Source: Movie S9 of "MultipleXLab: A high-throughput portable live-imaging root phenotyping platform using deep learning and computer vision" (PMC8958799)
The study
The authors build a portable camera system that images many upright agar plates of Arabidopsis, and use deep learning to find seeds and roots and measure germination and root growth in wild type and mutants.

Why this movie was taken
Each mutant group was run with its own wild-type (WT) control. Two WT plates are shown side by side: left, the control for the auxin mutants group; right, the control for the developmental mutants group. Seeds were sown about 1 cm apart on half-strength MS agar darkened with charcoal, kept 24 h in a growth room, then photographed hourly without lids. There is no fluorescent marker. Boxes are software bounding boxes around each detected seed, expanded as root pixels are found. Box colours (red, green, white) are not defined in the text; probably red is not yet germinated, green a tracked root, and white overlapping neighbours. The printed clock runs from 1 h to 94 h; no scale bar.

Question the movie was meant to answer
How do germination timing and root growth compare between the WT controls of the two groups?

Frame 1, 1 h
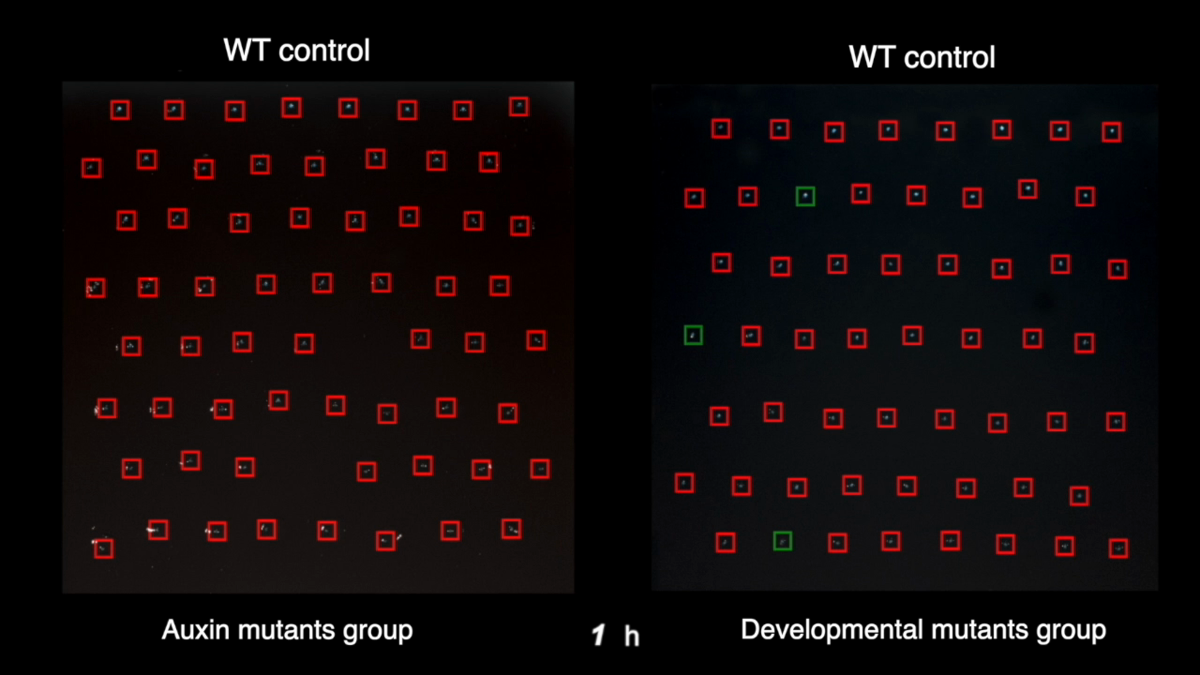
Each point on these plates is a wild-type Arabidopsis seed: a dormant-capable embryo wrapped in a thin living endosperm and a dead seed coat (testa). From other work, a seed imbibes water within hours, then resumes respiration, translation and reserve use while gibberellin comes to outweigh abscisic acid. The testa splits, the endosperm cap weakens, and cells of the lower hypocotyl and radicle elongate until the radicle breaks through. After that, the root meristem supplies new cells, their expansion behind the tip drives growth, and auxin-dependent gravitropism steers the root down the upright agar. Hourly imaging will probe when each radicle emerges and how fast each root then extends, and whether two wild-type populations agree well enough to serve as baselines for their mutant groups.

At 1 h, nearly all of the 62 seeds on the auxin-group plate and 56 on the developmental-group plate are compact specks. After 24 h in the growth room they are probably already imbibed and preparing for emergence, though this scale cannot show testa rupture. Three developmental-group seeds already carry the box probably meaning a tracked root. The one starting the fourth row has a short pale tip projecting below the darker seed body, probably a radicle already emerging; the other two show no convincing radicle and may be false software calls. Bright flecks beside some auxin-group seeds look like surface glare and should not be read as roots.

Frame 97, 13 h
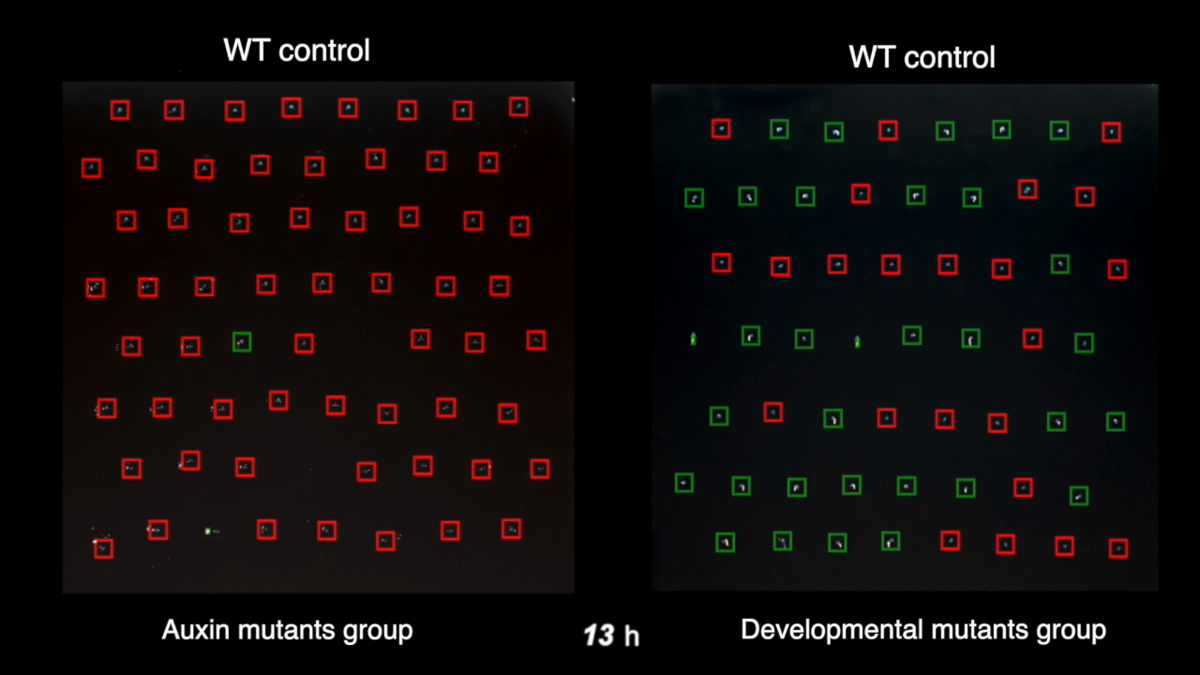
Radicles are now breaking out across the developmental-group plate: software calls rise from a few scattered seeds to about 33 of 56, most of them after 7 h. Fourth-row seeds lead, with three short pale tips there by 7 h, and many called seeds elsewhere now have a protrusion, usually pointing down the plate. In Arabidopsis this first protrusion comes mainly from expansion of cells at the hypocotyl-radicle transition pushing through a weakened endosperm, with little need for division (PMC8219041). The staggered onset fits seeds crossing their gibberellin/abscisic acid threshold at different times; the third row lags, with one call in eight.

The auxin-group seeds remain essentially compact. Their few calls mostly come and go, and the one now traced near the bottom follows glare. Since both plates are wild type, the lag probably reflects seed batch, residual dormancy, temperature or water supply, which this movie cannot separate.

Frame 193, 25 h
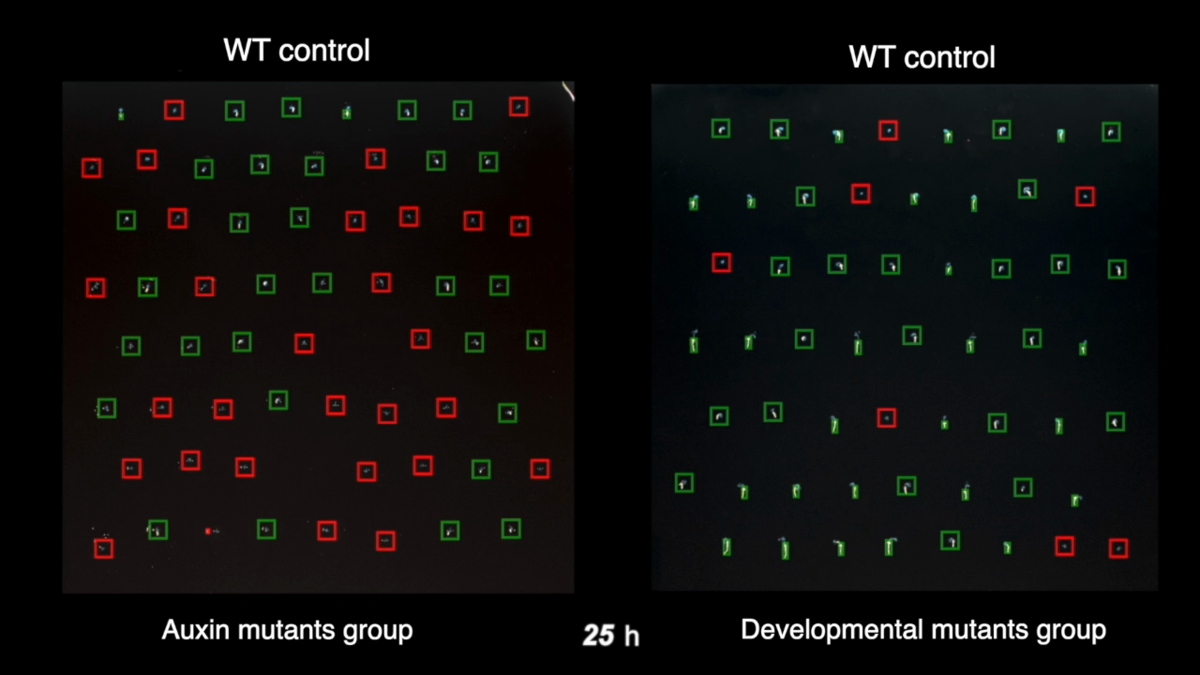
The auxin-group seeds now enter their own wave of radicle emergence: called seeds stay at a handful until 19 h, then climb to about 32 of 62, and pale, often downward protrusions grow beside many of them. That roughly matches the developmental group at 13 h (33 of 56), so this population is delayed by about 12 h rather than unable to germinate. The steep rise suggests that many embryos gained enough growth force, against a weakened endosperm, within a few hours. The lower rows lag, with one call in seven in the second-lowest, and some calls may still be glare; the bottom-row one has reverted.

The developmental group is near completion at 49 of 56. Its third row caught up mostly by 17 h, so that lag was brief. Its earliest seedlings, especially in the fourth and bottom rows, now extend short roots down the plate, consistent with gravitropism. Growth is probably shifting from embryonic cell expansion to meristem-fed elongation, fuelled by seed lipid, but cells are unresolved here.

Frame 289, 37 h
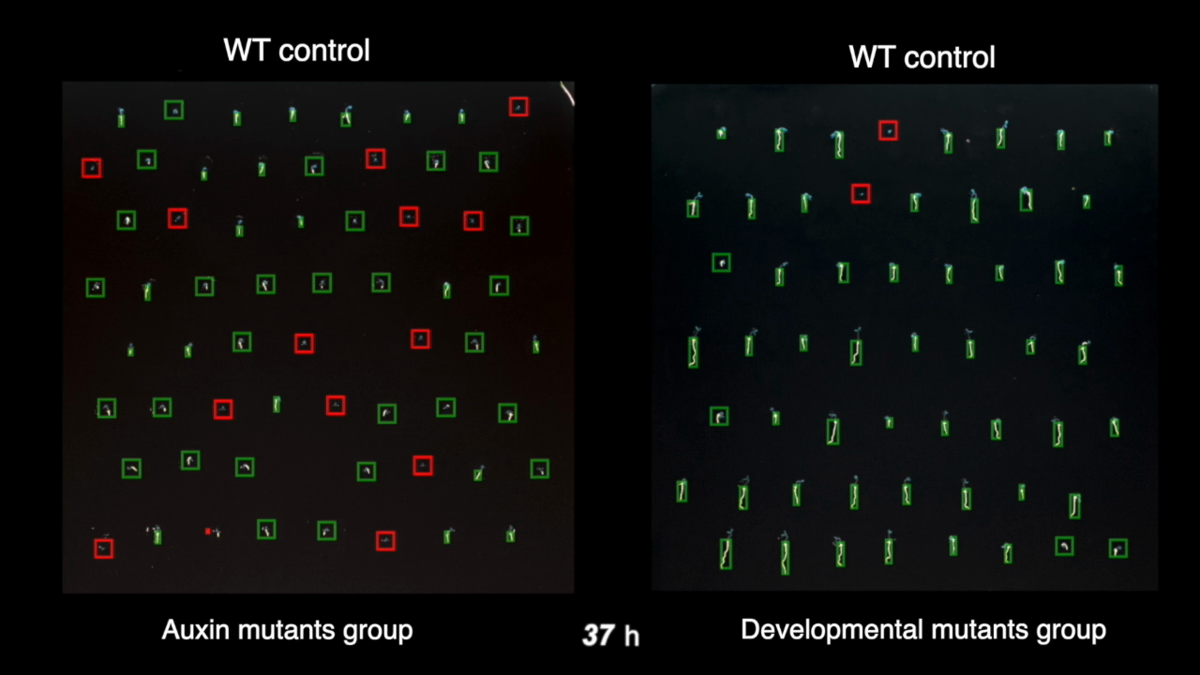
The developmental-group population has nearly finished germinating and is now mainly growing roots. Calls reach 54 of 56, with the last two bottom-row seeds joining by about 33 h, while two seeds in the top two rows still look compact and may be dormant or dead. The longest bottom-row roots have roughly doubled in length and run down the plate. Using the 1 cm sowing distance, typical roots extend about 0.18 mm per hour until about 32 h, the longest slightly faster. Across rows, extension then slows together to about 0.09 mm per hour by 35-37 h. A slowdown shared by seedlings of different ages points to a plate-wide cue, such as a light, temperature or clock-driven change, rather than each root's own stage; none of these was recorded.

The auxin-group wave is slowing: calls rise from 32 to about 48 of 62, and many early seedlings now have short downward roots. The second-lowest row jumps from one to six of seven, so its lag was brief. One fifth-row call reverted, and that seed still shows no radicle. An uncalled bottom-row seed does show a short radicle from about 33 h, missed because its trace stays on nearby glare.

At 77%, this group trails the developmental group at 25 h (88%), so its emergence is slightly more spread out than a simple 12 h shift predicts.

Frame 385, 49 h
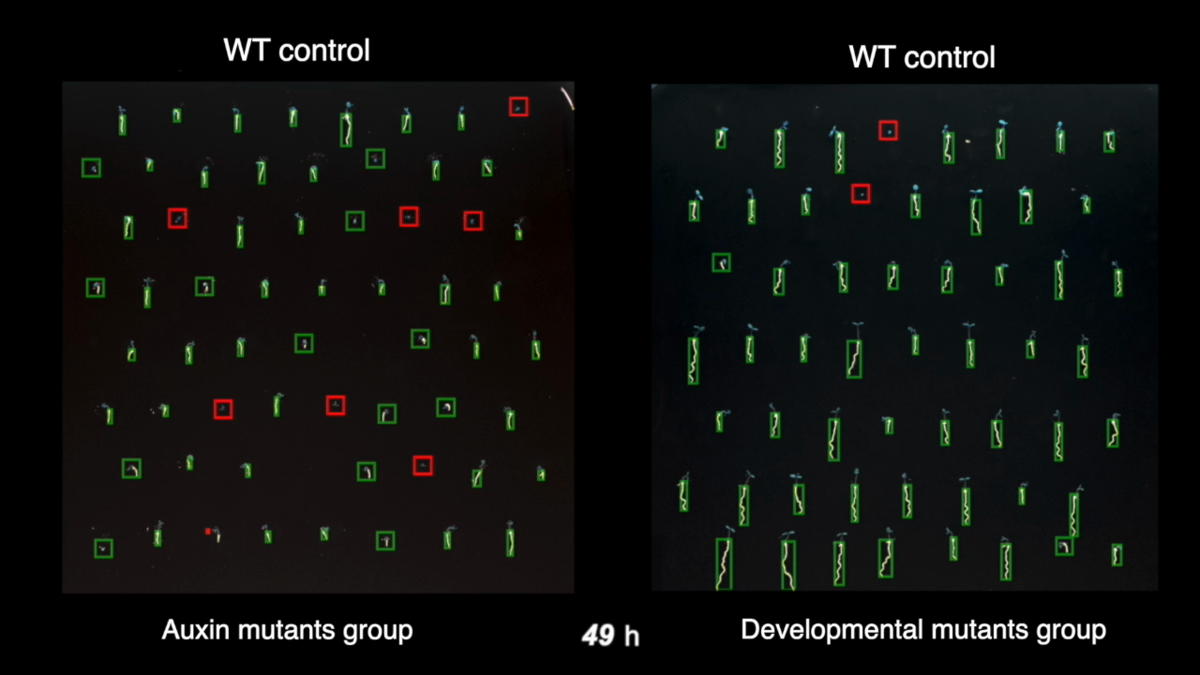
The developmental-group seedlings are now accelerating as they establish. Mean root extension climbs from a low near 0.08 mm per hour at about 37 h to about 0.24 at 49 h, with the longest roots averaging 0.2-0.3. Hypocotyls speed up over the same hours, and cotyledons spread above several of them in the fourth and sixth rows. A joint rise of root and shoot in most seedlings suggests a shared signal; photosynthesis beginning to supplement seed lipid may add to it. Many roots now zigzag as they descend. In Arabidopsis on agar such waving involves gravity and contact with the surface, though how far it is active tropism or passive mechanics is debated (PMC9187721). Germination stays at 54 of 56, which makes dormancy or death likelier for the two silent seeds. One hooked bottom-row radicle, called only at about 33 h, is still short, so at least part of its delay is its late start.

The auxin group adds six calls, reaching about 54 of 62 (87%), as late starters emerge one by one. Two of the called seeds, in the second and third rows, still show no clear radicle, while the uncalled bottom-row seed has a real root. Most of its roots remain short, growing about 0.1 mm per hour, but one top-row root roughly doubles at about the developmental-group rate. Late emergence therefore does not preclude rapid elongation, although the group still trails the developmental group at 37 h (96%).

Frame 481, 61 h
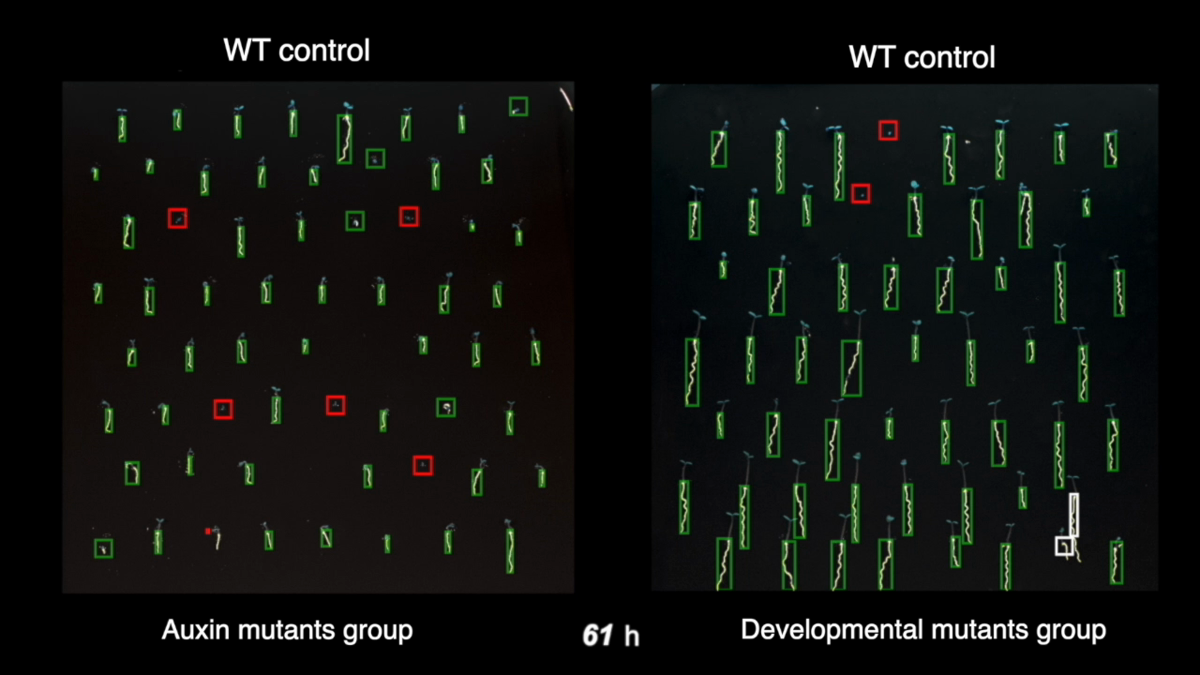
Developmental-group seedlings pass through a burst of growth at both ends and then slow, while germination holds at 54 of 56. Mean root extension peaks near 0.29 mm per hour at about 53 h, the fastest roots averaging 0.35-0.4 over the interval, then falls to about 0.16 by 61 h in upper and lower rows alike. Hypocotyls follow the same rise and fall. This is the second shared slowdown, roughly a day after the dip at about 37 h, so a daily growth rhythm is likely. From other work, Arabidopsis main roots oscillate daily in long days, with the rhythm blurred in continuous light (PMC8290196). One long fourth-row root slows further as its tip meets the cotyledons of the seedling below. Hypocotyls lengthen strikingly in the lower rows but stay short in the top two. Since hypocotyls grow by cell expansion restrained by light, the lower seedlings may receive less light and have more PIF activity, although light was not measured here. Bottom-row roots reach the imaged edge; one sixth-row root and the hooked bottom-row radicle outgrow fixed boxes, so their growth is under-measured.

In the auxin group, calls near a plateau at about 56 of 62; two faint seeds flicker between calls. Its roots mostly grow only 0.1-0.15 mm per hour, about 0.25 in the leading top-row root, and they too slow, to about 0.07 by 60 h. Both plates dipping together supports a common daily cue.

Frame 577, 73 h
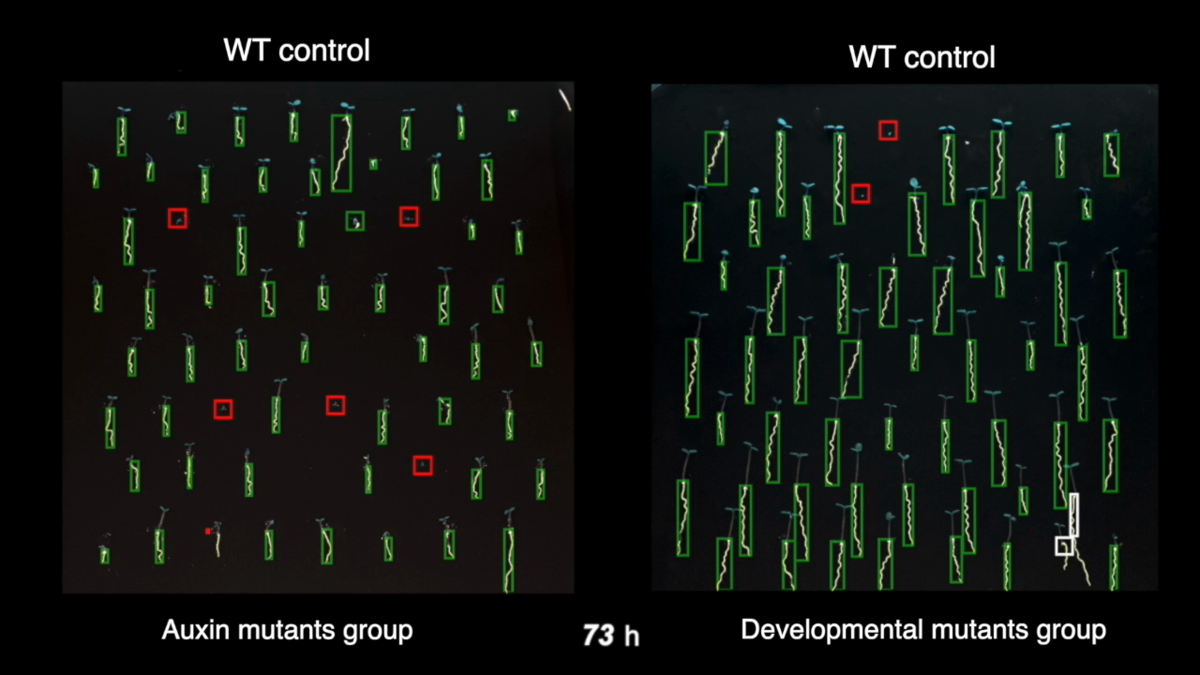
Both populations are now mostly past germination, and their roots come out of the shared dip and speed up again. In the developmental group, mean extension recovers from about 0.16 mm per hour near 62 h to about 0.26 by 71-73 h, with most unobstructed long roots averaging 0.25-0.33 over the interval. Growth is therefore not steady: peaks near 53 and 73 h lie a little under a day apart. A day-night cue, the circadian clock or both could set this rhythm by changing cell expansion or carbon supply, and the movie records neither. Calls hold at 54 of 56. The sixth-row root beyond its box also keeps pace, and the hooked bottom-row radicle now extends well below its frozen box, so it was slow to start rather than arrested. The slowed fourth-row root still ends at the cotyledons of the seedling below, so contact or a hidden tip may explain its pause.

Auxin-group calls stay near 56 of 62, but late starters in the sixth and bottom rows now show measurable radicles. Its mean rate rises in step, from about 0.07 to 0.17 mm per hour; many established roots average 0.1-0.2, while the leading top-row root reaches roughly 0.4. Fast growth is therefore possible here.

Hypocotyls now lengthen more in lower rows on this plate too, to about 2 mm, while upper seedlings stay short. Repetition in a second wild-type population strengthens a positional cause, possibly weaker light lower down.

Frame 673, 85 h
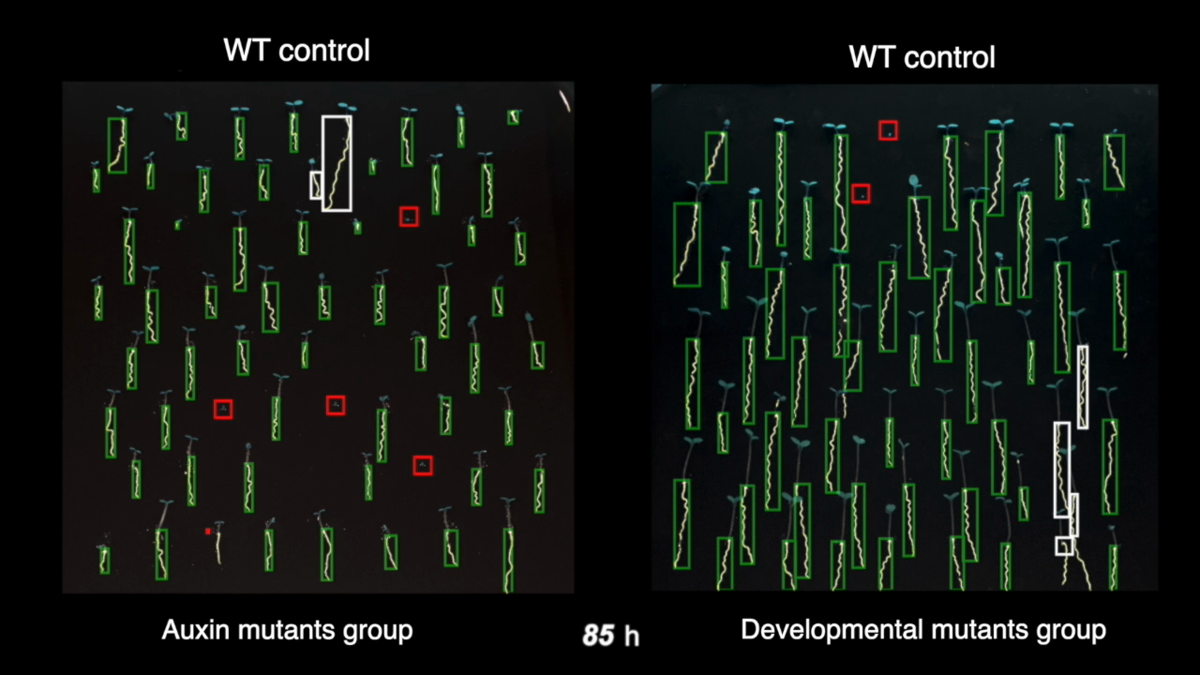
The developmental-group seedlings are still elongating strongly, but output now differs by position. Most measurable roots in the top three rows advance about 0.3-0.4 mm per hour, fourth-row roots about 0.27, and many fifth- and sixth-row roots only about 0.13. The slower roots tend to belong to seedlings with longer hypocotyls, a pairing that fits weaker light lower down: in Arabidopsis, shade favours hypocotyl growth, and light on the shoot sets how much sugar reaches the root (PMC8290196). Neighbours and the imaged edge also hide some tips, so part of this slowing may be apparent. The fourth-row root that paused at its neighbour's cotyledons reappears below them at about 74 h and lengthens again, so it had passed an obstacle or been hidden and had not stopped for good. After about 82 h mean extension falls again, to about 0.18 mm per hour, the third shared slowdown.

The auxin group gains a late third-row starter, first called at about 75 h. Including the uncalled bottom-row root, about 58 of 62 have germinated (94%), against 54 of 56 (96%). The two wild types therefore differ mainly in timing, not germination capacity. Established auxin-group roots mostly grow 0.12-0.2 mm per hour, the best about 0.25, and their mean dips to about 0.12 near 83-85 h. The leading root eases to about 0.3 while slanting into its neighbour's space.

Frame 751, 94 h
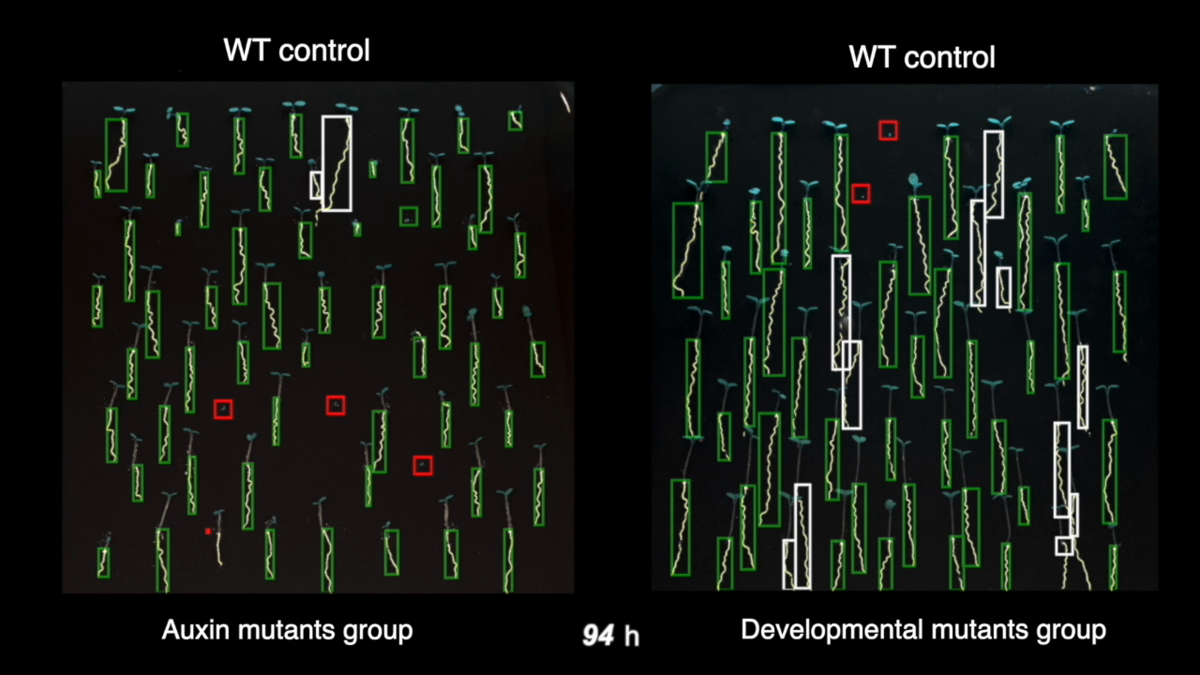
Both wild-type populations are now extending roots at broadly similar rates, partly because they sit at different points of their daily swing. Auxin-group roots rebound from about 0.12 to 0.2 mm per hour on average, most between 0.1 and 0.3. Measurable developmental-group roots bottom out near 0.14 at about 88 h and recover to about 0.2, with many tips now hidden. The similarity therefore does not show that the later plate has caught up; its median root reaches only about 9 mm below the seed, short of the roughly 11 mm the developmental group had at 73 h. Slower growth, and not only younger age, probably contributes. The developmental group's upper-to-lower contrast narrows, with some fifth-row roots near 0.3, so my inference that low light limits lower root growth is weaker, although lower hypocotyls remain long on both plates.

The fourth-row root's sudden traced gain is the software recovering hidden length, not a growth spurt. As neighbours converge, several boxes freeze while tips, including the auxin group's leading root, grow beyond them.

One late third-row auxin-group seed is first called in the last hour, without a clear radicle; if real, 59 of 62 (95%) have germinated, against 54 of 56 (96%). These controls share germination capacity but differ in timing, so each mutant group needs its own.

